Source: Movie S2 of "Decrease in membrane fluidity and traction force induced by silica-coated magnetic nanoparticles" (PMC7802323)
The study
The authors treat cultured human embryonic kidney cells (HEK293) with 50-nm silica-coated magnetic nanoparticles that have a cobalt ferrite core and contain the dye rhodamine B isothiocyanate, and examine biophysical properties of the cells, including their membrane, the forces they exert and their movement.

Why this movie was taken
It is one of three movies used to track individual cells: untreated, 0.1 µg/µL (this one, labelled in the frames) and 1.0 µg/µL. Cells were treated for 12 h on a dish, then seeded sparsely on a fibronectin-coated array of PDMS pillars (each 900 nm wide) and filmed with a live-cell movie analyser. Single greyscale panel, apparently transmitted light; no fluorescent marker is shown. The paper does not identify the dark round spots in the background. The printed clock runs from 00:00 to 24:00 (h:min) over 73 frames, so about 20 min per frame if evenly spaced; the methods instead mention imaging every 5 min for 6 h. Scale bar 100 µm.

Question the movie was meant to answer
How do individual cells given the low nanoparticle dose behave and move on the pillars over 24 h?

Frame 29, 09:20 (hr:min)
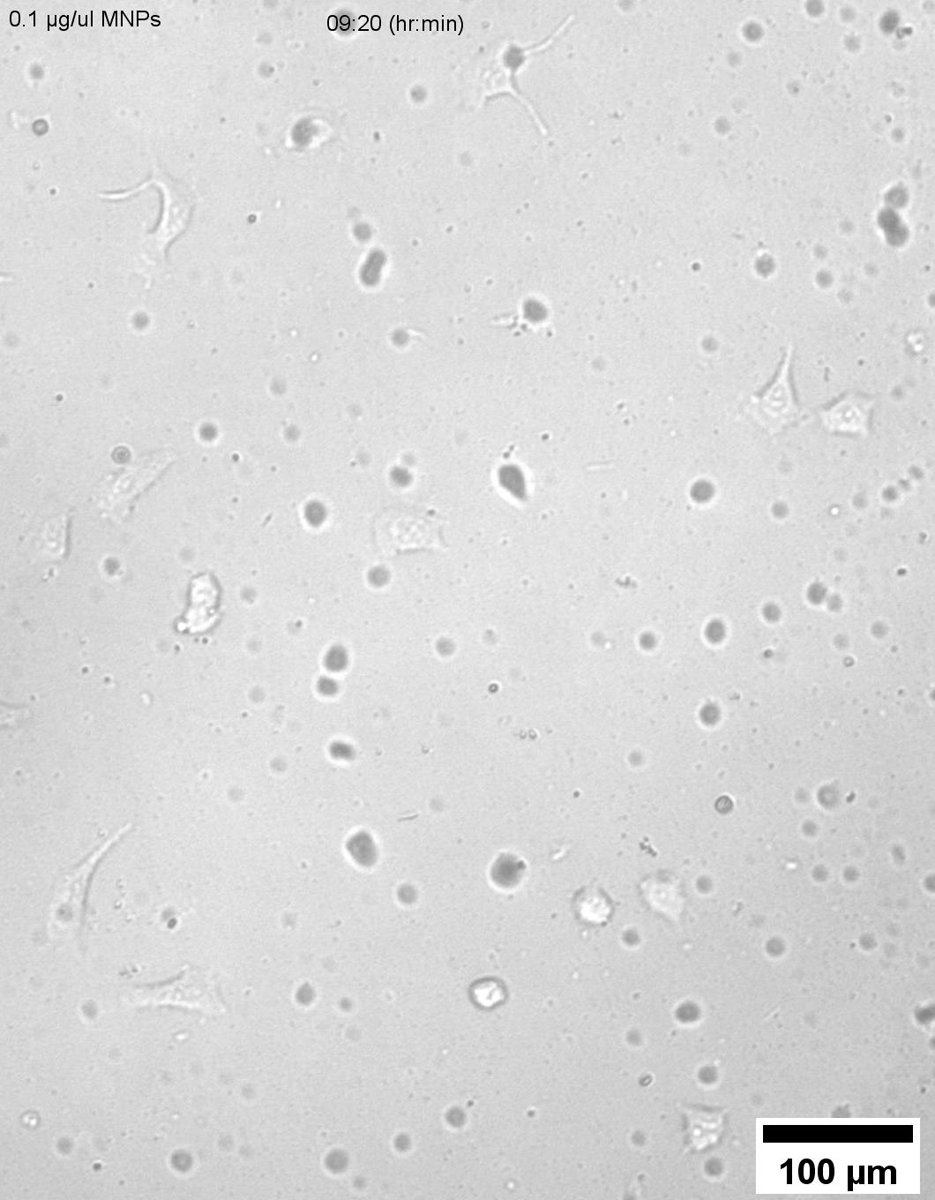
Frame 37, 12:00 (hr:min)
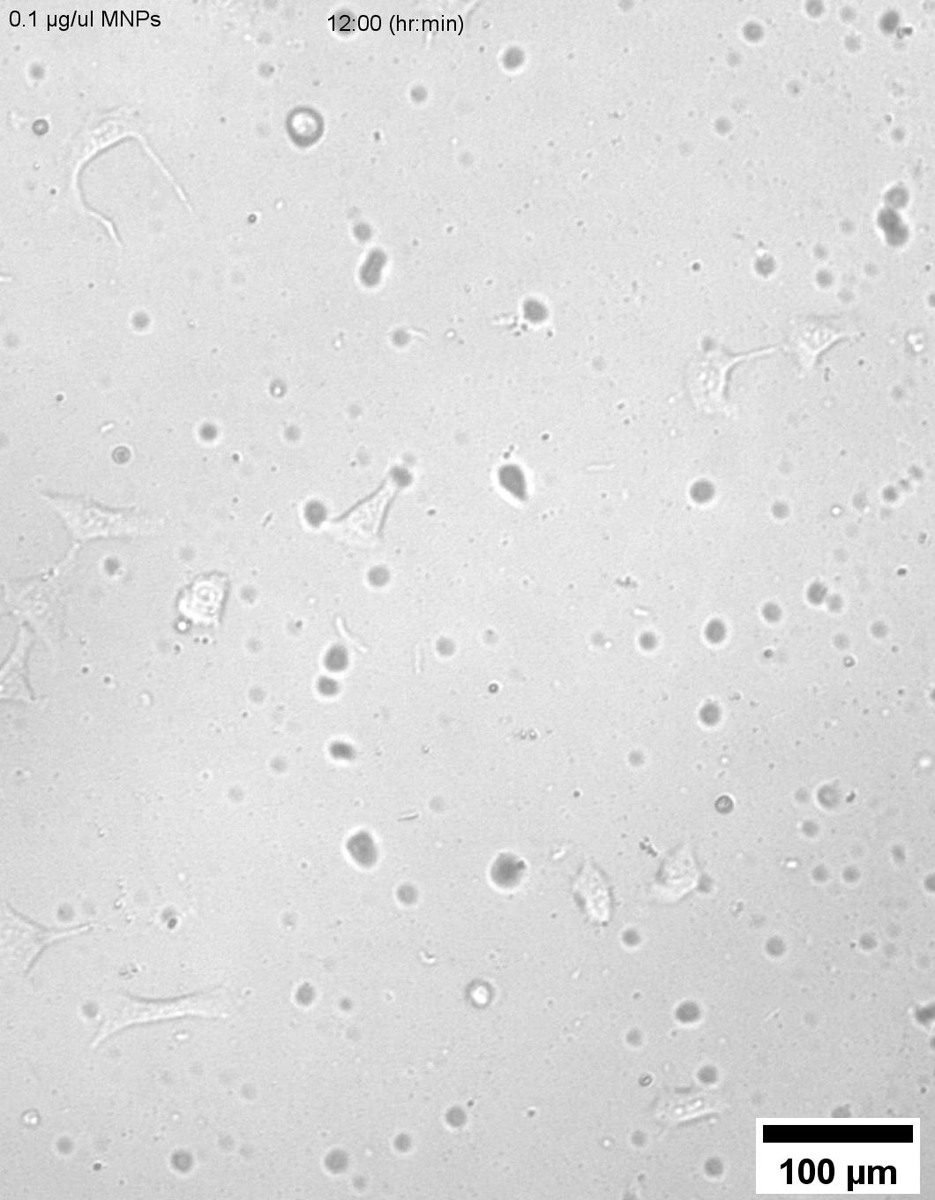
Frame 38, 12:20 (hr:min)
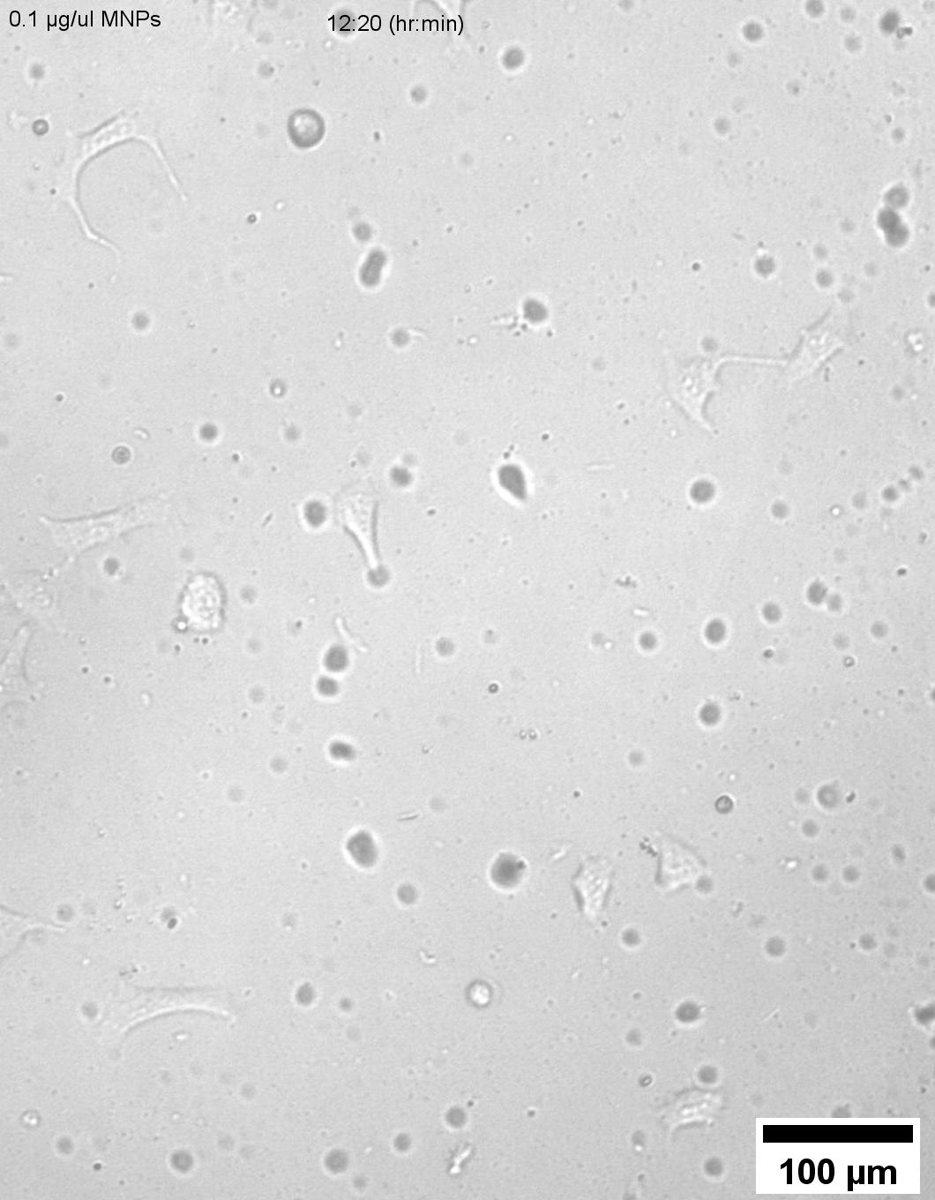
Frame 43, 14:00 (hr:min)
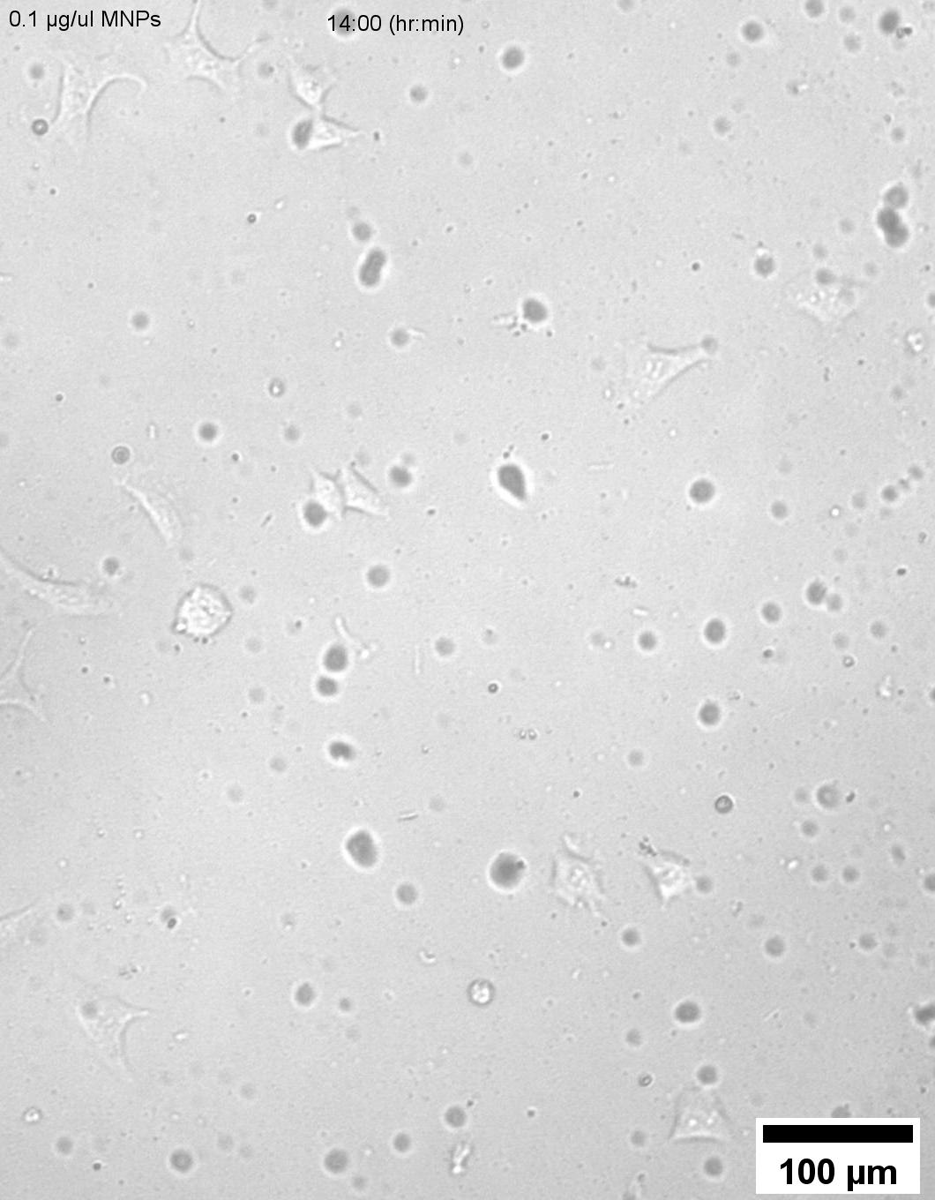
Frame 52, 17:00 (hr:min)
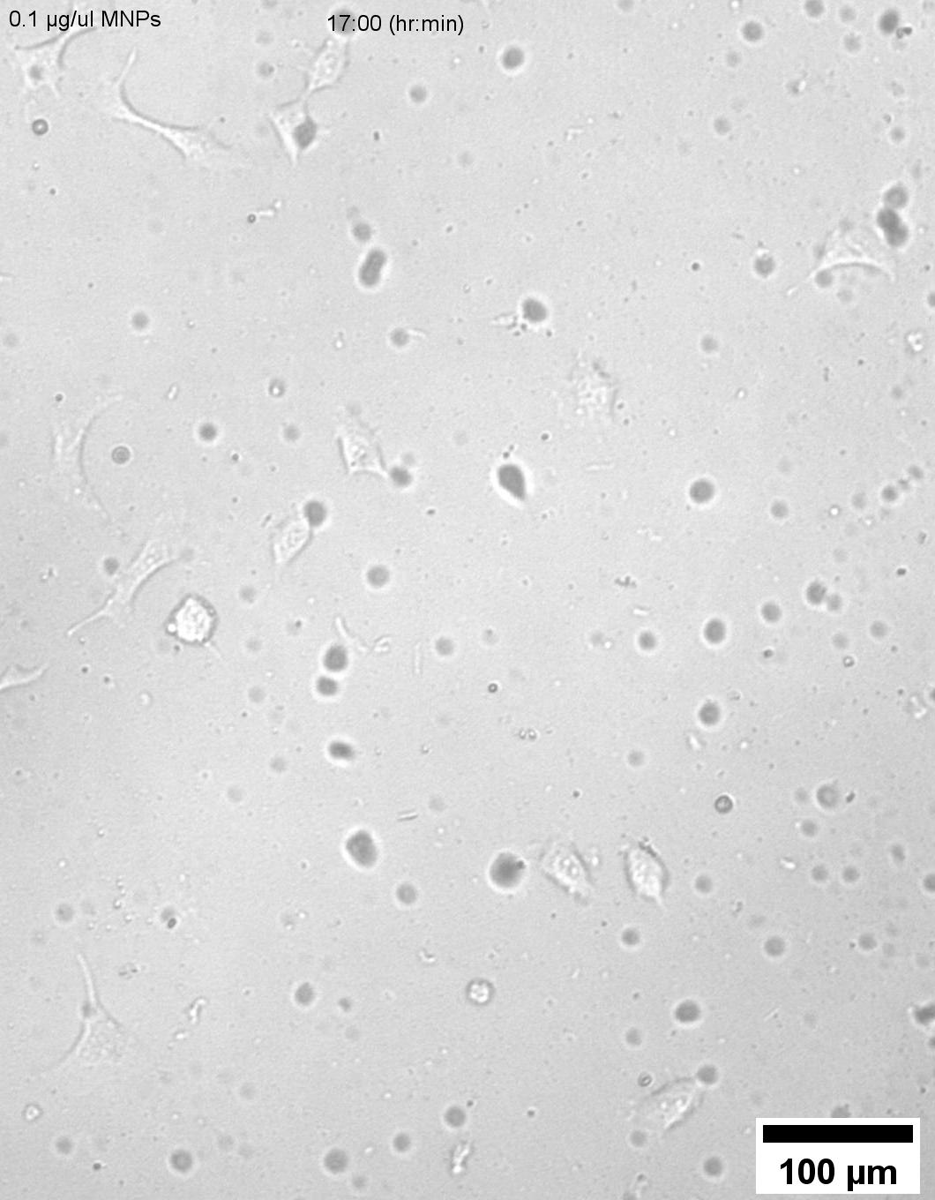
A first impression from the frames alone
Apparent daughters stay a thick, compact body for about 14 h, then spread and show a boundary. Seen: a long-rounded cell becomes two-lobed at 06:40. By about 12:00 it has merged into one granular, knobbly outline. It stays thick and spiky until about 20:40, then flattens, and shows two parts with a boundary by 24:00. Most other daughters in the same field flatten within about an hour. Established: daughters normally lower cortical tension and rebuild integrin adhesions soon after cleavage. Inference: the sisters may have compacted into a doublet in which cell-cell adhesion and cortical tension outweighed matrix adhesion. This would explain both the loss and the return of the boundary without injury. Failed cytokinesis, a heavy particle share or local lack of fibronectin remain possible. The untreated movie also has cells that stay round for hours, so prolonged roundness alone is not a dose effect.

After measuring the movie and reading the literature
Sister cells merge in outline, then part again
After one kidney cell divided, its two daughters lost their visible border for about 13 hours in one knobbly body that later flattened and split in two; some untreated pairs also stay compact for hours, and one lost its readable border for at least about 4 hours, so nanoparticles are not needed for this kind of behaviour.

What is inside the merged body is untested: this bright-field movie shows neither nuclei nor membranes, so cause and mechanism stay open.

A dividing cell normally rounds, cleaves and flattens its daughters back onto the substrate. One HEK293 cell at the low nanoparticle dose, 1 of 12 divisions scored in the movie, took most of a day over the last step.

The sequence is real. The mother, round since seeding, showed a plate-like bar and cleaved at 06:40. For four hours the daughters lay side by side with a clear border. At 10:40 the border vanished within one frame step. A curved-path border score fell from a median of 22.6 to 14.1, inside the single-cell range (6.7-16.0, median 12.1), and returned to 20.9 only in the last frame; a straight-line score agrees. The body was not uniformly compact, as first reported: it partly flattened around 12:00-14:00, re-compacted until about 20:00, then spread and split. No other cell joined it.

Controls make much of this ordinary. Pair P2 in the same movie stayed thick for about four hours but kept its border. In the untreated movie, 2 of 5 pairs were long-lived compact pairs. One of them flattened joined, re-compacted, and for at least four hours scored 14.0, like the focal pair, before flattening as two lobes. Nanoparticles are therefore not needed for compaction. No other pair shows the full 13-hour loss followed by splitting.

Mother history is only a lead. Three of 4 pairs whose mothers never spread kept a thick halo at one hour, against 0 of 11 from spread mothers in these two movies. The fourth did not, p values were 0.085, 0.066 and 0.038, and two high-dose pairs with spread mothers also stayed thick.

The first reader's idea, sisters held to each other more strongly than to the matrix, is plausible; I favour a loose version, two sisters with an unreadable interface. The main rival is late furrow regression to a binucleate cell later pulled in two. The abrupt, long loss favours it; the untreated pair with the same score and visible lobes speaks against needing it. Unchanged area at the loss argues against stacking or engulfment.

The nearest opened work shows detached fibroblasts staying bilobed and separating by traction, fibroblast daughters fusing on soft gels, and HEK293 cells in spheroids failing to separate. The source paper uses the movies for distance and speed only, in the passages, figures and supplement checked.

This is one new case of a known, adhesion-dependent kind. Nuclear and membrane labels across 10:00-24:00 would decide it.

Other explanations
1. Furrow regression to a binucleate cell, later pulled apart by spreading (about 30%). For: border loss in one step 4 h after cleavage, scores in the single-cell range, one concentric pattern, slow splitting from one sheet. Precedent: fusion of daughters on soft matrix. Against: nuclei are not resolved; median score slightly above single cells; untreated c29 reached the same score with lobes seen before and after. Cells that split in the cytofission work kept an ingressed bridge.

2. Furrow stayed ingressed with an unbroken bridge and lobes folded together, then tension parted them (about 12%). For: bilobed cells persist for long times in checks. Against: no bridge visible, but resolution is too low to rule it out.

3. One daughter climbed onto or inside the other (about 5%). For: concentric rings. Against: area did not fall when the border vanished (1278 to 1234 µm²).

4. A second cell landing, or drift/focus artefact (<2%). Against: continuous tracking, small shift, fixed specks.

Particle load: not needed for compact pairs (untreated c21, c29). A contribution to duration is untested with one field per dose.

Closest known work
Nearest: PMC6702736 (opened by search terms). Detached human fibroblasts stay bilobed for up to 25 h, then mostly divide by cytofission on fibronectin; a minority regress to binucleate. Same: separation delayed by poor adhesion. Differs: forced suspension, fibroblasts, labelled.

PMC5823655 (opened): tension-driven abscission after re-plating, about 60% within 9 h, fewer on soft matrix.

PMC4571092 (opened): dermal fibroblasts on soft fibronectin gels form midbodies, then daughters fuse. Same: late border loss. Differs: no later splitting in the passages read.

PMC5438690 (opened): HEK293 spheroids fail to separate and become binucleate; normal when spread on glass. Same cell line; differs in 3D context.

PMC10104879 (abstract only): mitotic integrins weaken matrix and strengthen cell-cell adhesion. PMC5127043 (abstract only): nanoparticles induce binucleate macrophages; other particles and cells.

Left as new: one unlabelled example in an attached HEK293 cell on pillars of border loss for about 13 h followed by splitting without a second mitosis; mechanism unknown.

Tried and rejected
- Mother-state rule (never-spread mothers give slow pairs): demoted to a lead; c29 contradicts it by halo, both high-dose spread-mother pairs contradict it, p values are marginal.
- First halo curves biased low for stationary pairs by their baseline; replaced by a fixed-speck mask. Halo still counts passing neighbours, and falls if daughters leave the window.
- Straight-line border score misses some visible lobes and is sometimes high in single cells, so a curved-path score was added; it too separates c29's visible lobes only weakly.
- One sixth track in a check, labelled a single daughter, picked up both members of P2 (median 20.5) and is not counted as single.
- A first version of the final test gave no output and was rerun.
- Temporal-median subtraction dropped because stationary pairs enter the median.
- Dose statistics not attempted: one field per dose. One literature search on mother and daughter spreading gave no match.

